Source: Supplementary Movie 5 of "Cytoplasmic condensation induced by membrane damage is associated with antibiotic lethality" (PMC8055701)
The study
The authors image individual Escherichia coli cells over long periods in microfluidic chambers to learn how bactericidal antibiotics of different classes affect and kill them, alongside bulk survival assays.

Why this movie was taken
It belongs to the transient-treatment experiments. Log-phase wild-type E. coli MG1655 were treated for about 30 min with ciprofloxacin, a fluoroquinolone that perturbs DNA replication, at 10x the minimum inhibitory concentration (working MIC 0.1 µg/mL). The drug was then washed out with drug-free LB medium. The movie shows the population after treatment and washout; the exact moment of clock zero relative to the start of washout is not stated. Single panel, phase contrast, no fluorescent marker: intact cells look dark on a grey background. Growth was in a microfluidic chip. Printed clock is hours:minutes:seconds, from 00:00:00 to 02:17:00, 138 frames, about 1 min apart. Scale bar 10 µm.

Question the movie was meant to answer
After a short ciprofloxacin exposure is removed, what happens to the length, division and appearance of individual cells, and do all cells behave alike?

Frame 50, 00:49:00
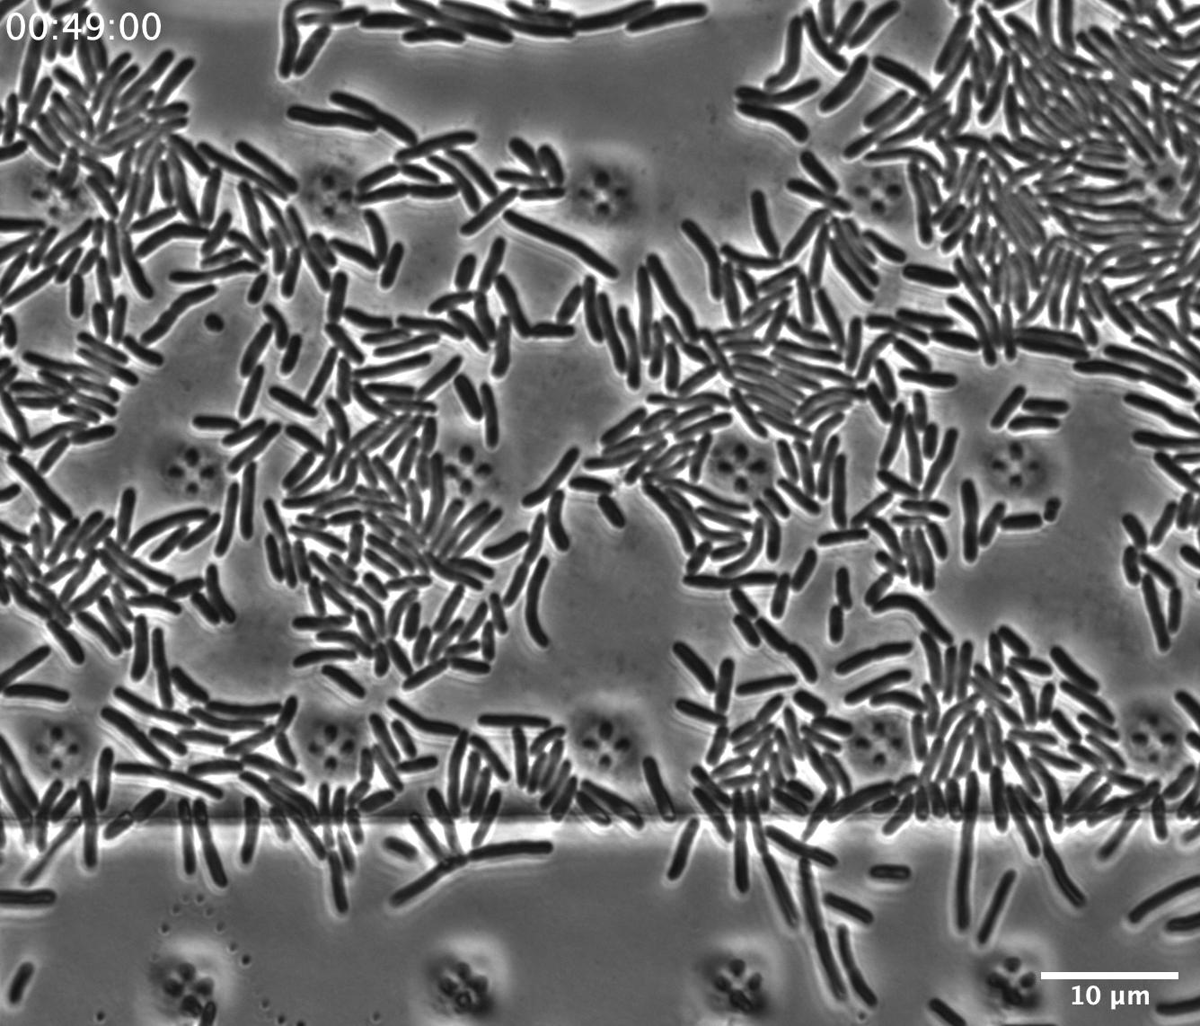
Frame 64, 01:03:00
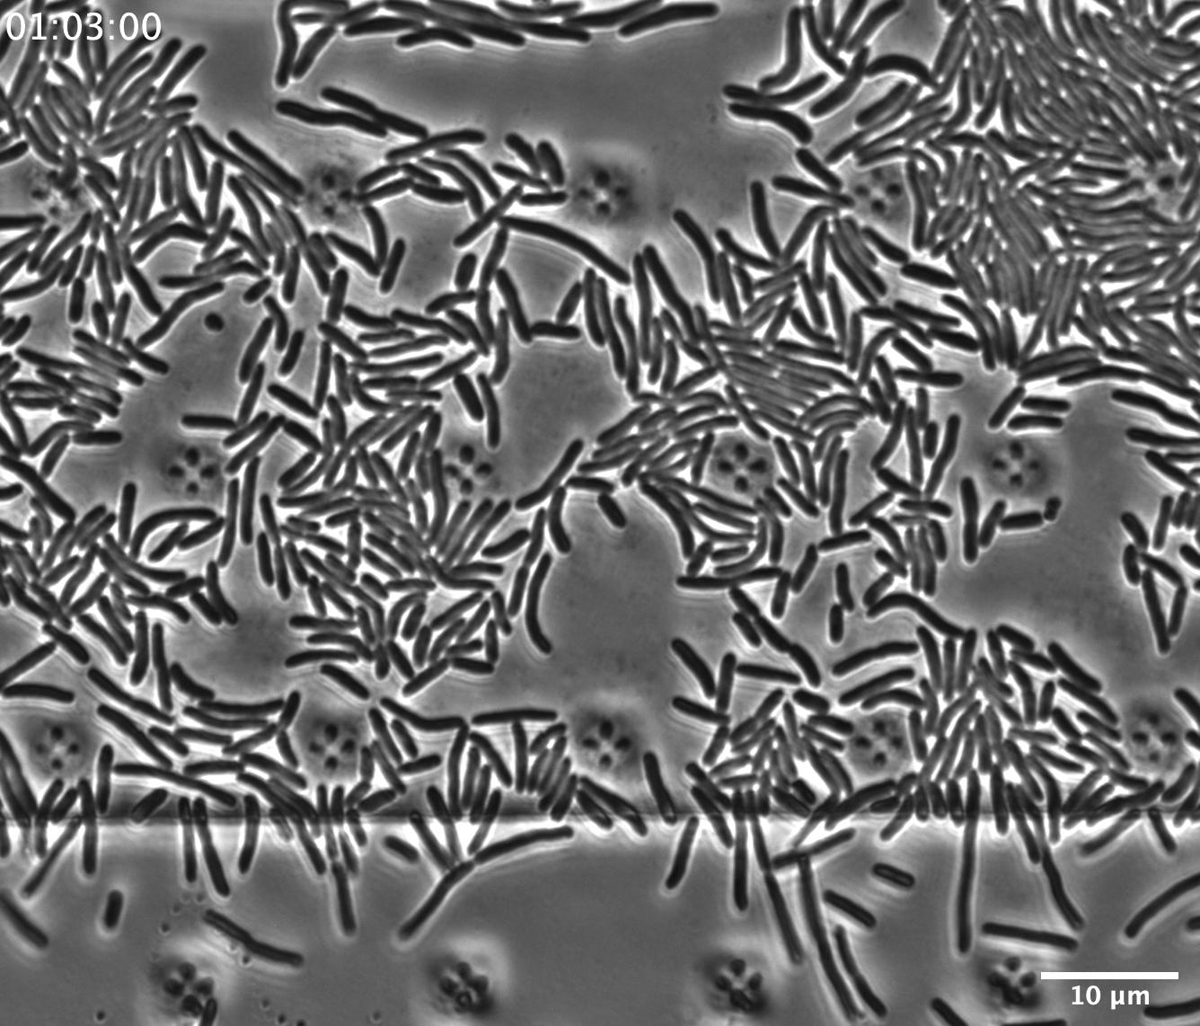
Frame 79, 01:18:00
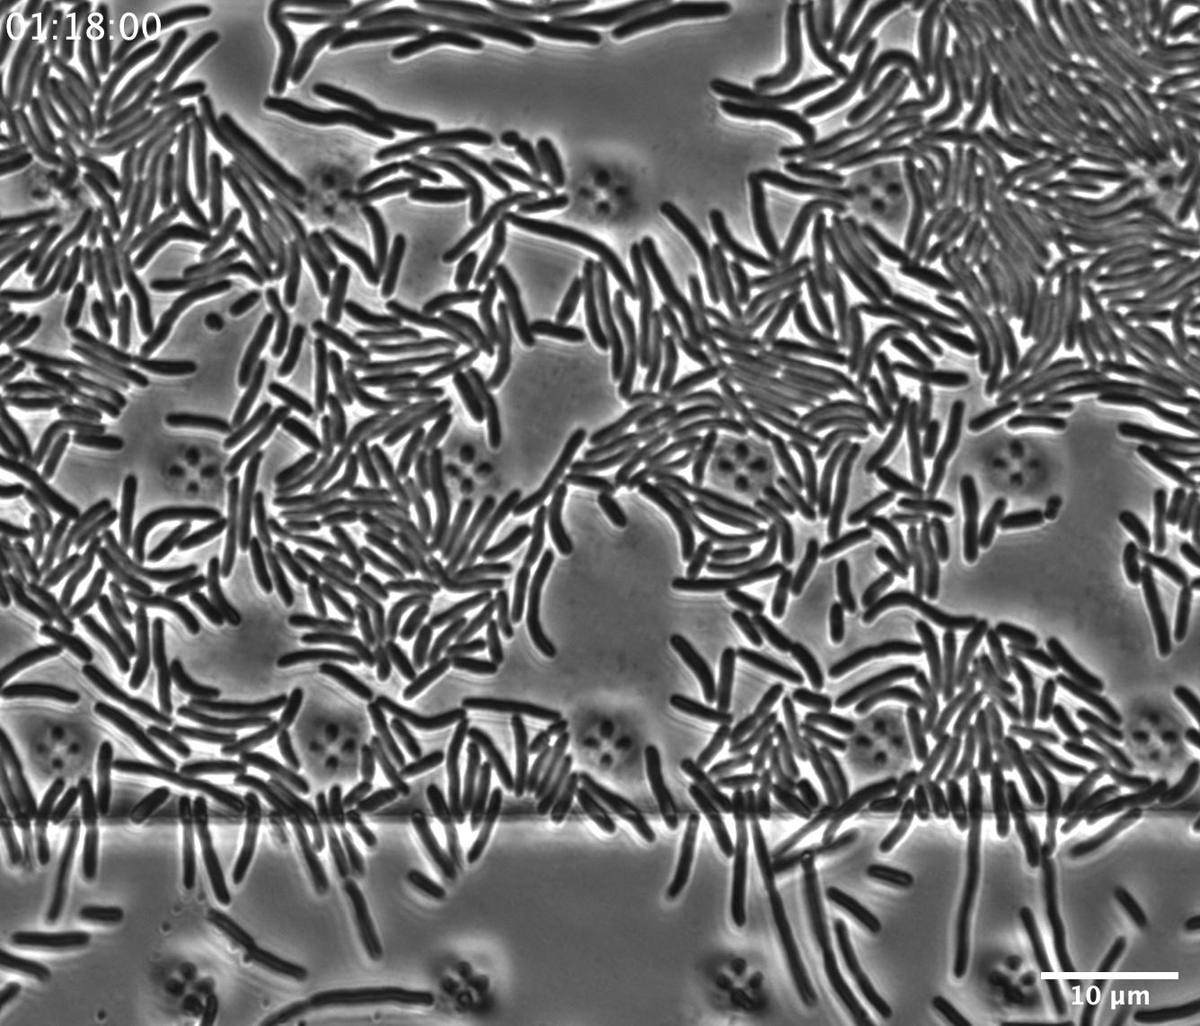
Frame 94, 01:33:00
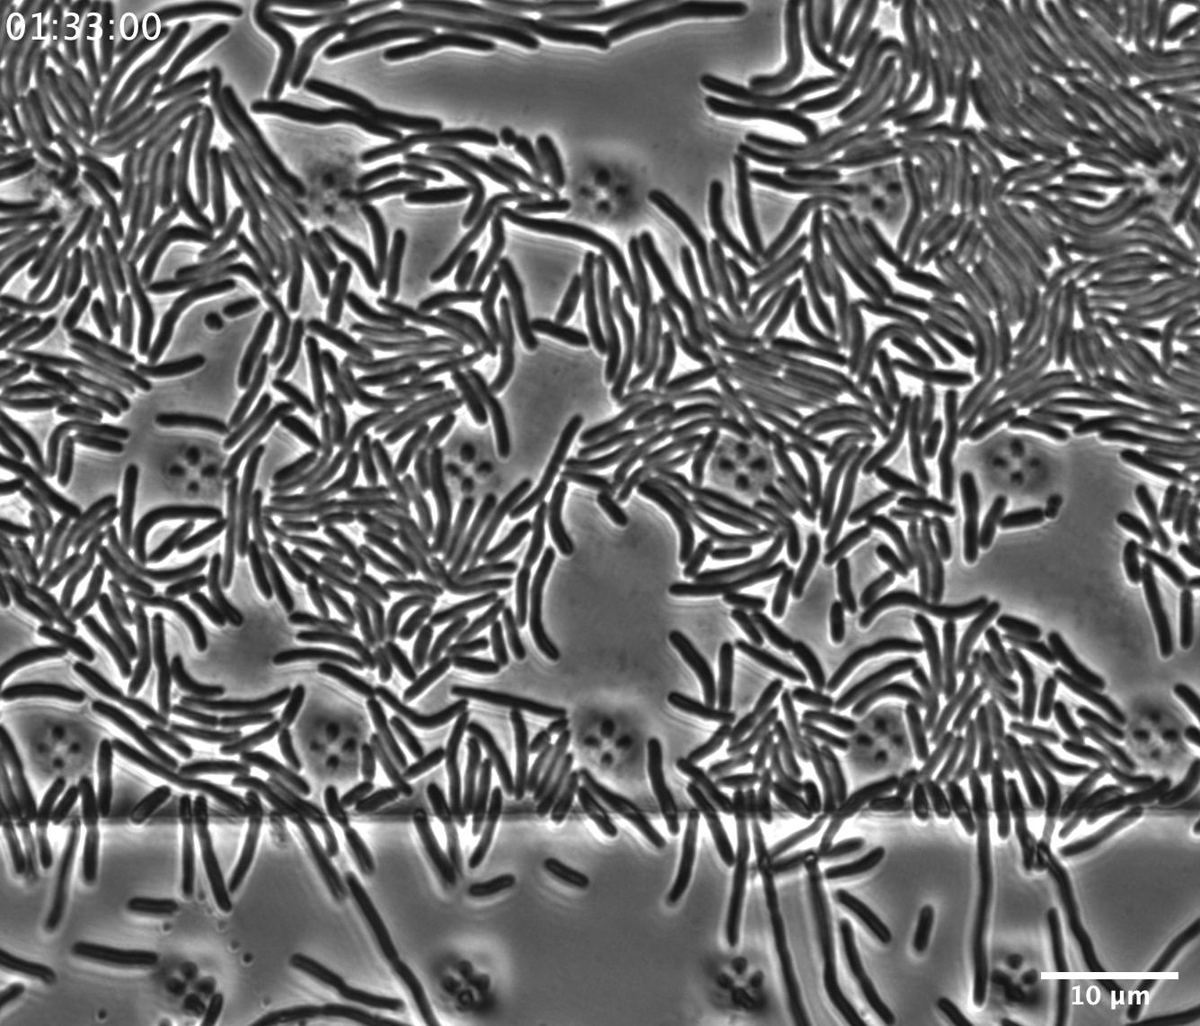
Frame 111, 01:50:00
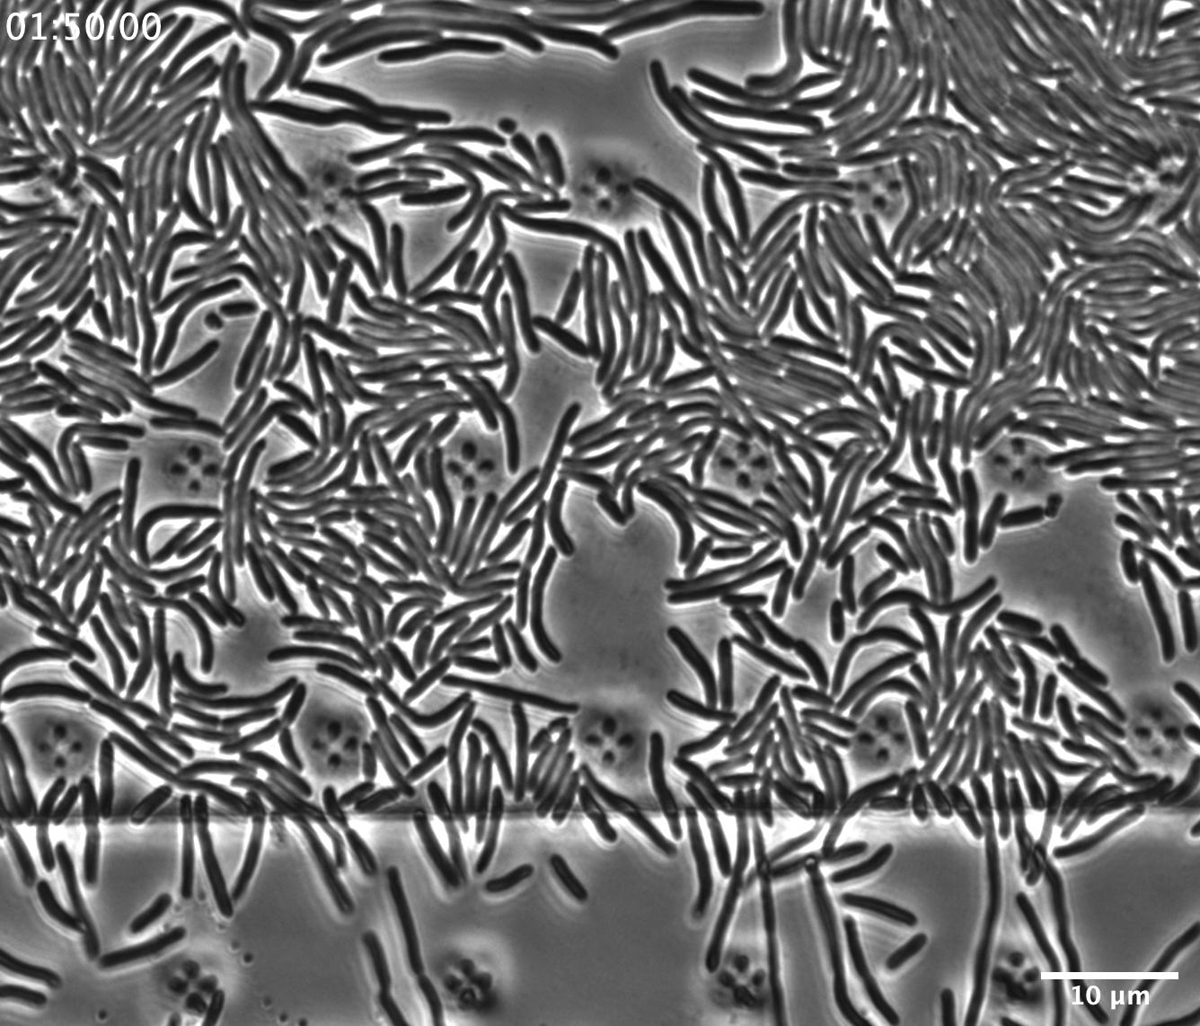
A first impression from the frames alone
A patch of cells stays short and becomes more numerous while neighbouring colonies filament: a possible lineage that kept or resumed division. In frames: early on this spot holds only a few short or pinched rods. Around frames 71-87 there are clearly more, and by frames 98-118 a compact cluster of many short rods, close to normal log-phase length, borders the open space. Cells in the upper-right colony at the same times are several times longer and smooth. The notes did not follow this patch, and it bears on their claim of no convincing late midcell division. Inference: these could be descendants of one or two cells with little or repaired DNA damage, low SOS induction, or a replication state that limited breaks at exposure. Cells entering from outside the field, or local crowding of slow cells, are alternatives. Individual septations cannot be confirmed at this magnification.

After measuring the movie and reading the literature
Short-cell patch fills mostly from the picture edge
A cluster of short bacteria that seemed to keep dividing after a brief antibiotic dose gained only one cell by clear division in view; most of the rest were already at, or slid in from, the picture edge, and the short ones were growing slowly or not at all.

First, what cannot be tested: where the cells entering the frame were born, and whether any of them has less DNA damage. The movie has no wider field and no reporter, and the paper has no second ciprofloxacin-washout movie.

After a short ciprofloxacin pulse most E. coli in this field lengthen. The first reader saw a spot at the right edge where short rods multiply and proposed a lineage that kept dividing. The appearance is partly real: whole objects rise from 4 at frame 1 to 10 at frame 98, median 3.1 um, while the upper-right colony's longest tenth exceeds 8 um. The median gap at frame 98 is small, 3.13 against 3.69 um. Later values suffer from merged and fragmented masks.

The lineage reading is not supported. I traced all 10 objects at frame 98 backwards. Five are the residents A, B, D and the two daughters of C, which divided before frame 20. Three crossed the right edge, seen also as leftward bands in a kymograph. The last two are one cell E, half of a pair cut by the edge at frame 1; its mask splits at frame 86, and division or squeezing against a neighbour cannot be told apart. So of 6 added objects, 3 entered, 1 separated from an edge pair, 1 came from a clear division and 1 is ambiguous.

The short cells are slow. One entrant stayed near 2.5 um for 42 frames. A and B elongate at 0.32-0.37 per h beside cells at 0.54-0.57, and D exceeds 7 um. The cause of slowness is untested.

Evidence the other way: E may have divided late; the entrants lie beside E's sister and might be its relatives; and late division does occur. A cell in the colony just below constricts at frames 94-104 and another splits near frame 86 at the left. Two such events contradict the notes' claim of no convincing late midcell division, but my scan is too unreliable to give a rate.

The paper states that filamentous or dividing cells recover after washout and sums each cell with its progeny in Fig. 3f,g; it does not mention this patch. Three other movies were only viewed by eye. The nearest opened work, PMC12074638, already tracked ciprofloxacin survivors that resumed division without prominent filamentation, so even the most generous reading would be a known behaviour.

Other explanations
1) A lineage that kept or resumed division. For: C divides early; E may divide at frame 86; entrants may be born off-screen; two late divisions occur elsewhere in the field. Against: residents A, B, D and both C daughters (5 of 5) show no septum after about frame 20 up to frame 100; D exceeds 7 um; the one fully in-view entrant, 442, does not grow over 42 frames. About 10%. The needed test, a wider field with lineage tree or SOS reporter, cannot be run.
2) Segmentation or halo artefact. Late masks (after frame 105) do fragment and merge, and one of the 10 objects at frame 98 may be a mask fragment of E; but the rods are separate by eye at frames 45-100. Contributes, not the main cause; about 5% alone.
3) Slow growth from crowding or damage explains why some stay short. A and B 0.32-0.37 per h against 0.54-0.57 for close neighbours; position alone is unlikely since they adjoin. Compatible with the best explanation; cause not testable here.

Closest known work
PMC12074638 (passages opened): E. coli persisters after 6 h ciprofloxacin; many filament then divide, while another type 'resumed normal growth and division without showing prominent filamentation'. Same: the behaviour the finding proposes. Differs: longer exposure, M9 medium, true lineage tracking. PMC6414640 (passages opened): persisters to ofloxacin filament and induce SOS before returning to normal; other drug and protocol. PMC8055701 is the source (passages opened). Others seen as titles and abstract openings only. Left as new: nothing demonstrated.

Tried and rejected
Alternative colony at lower right: elongates; one late division seen. Whole-field automatic split scan: 52 candidates, 22 in frames 10-29 and 4-9 per 20-frame bin later; of ten late candidates viewed only one, (222,718), is a clear midcell division, most others being neighbours separating. The scan missed the visible frame 94-104 division, so it gives no rate and cannot show that late division is rare. Stage drift about 10 px by frame 121 in pillar registration, mainly in y, failing afterwards: too small to make the leftward entry. No sharpness jump at frames 91-109. Back-tracking is imperfect: masks merge for one frame at 53, so links of 444 and 442 before that were judged by eye.

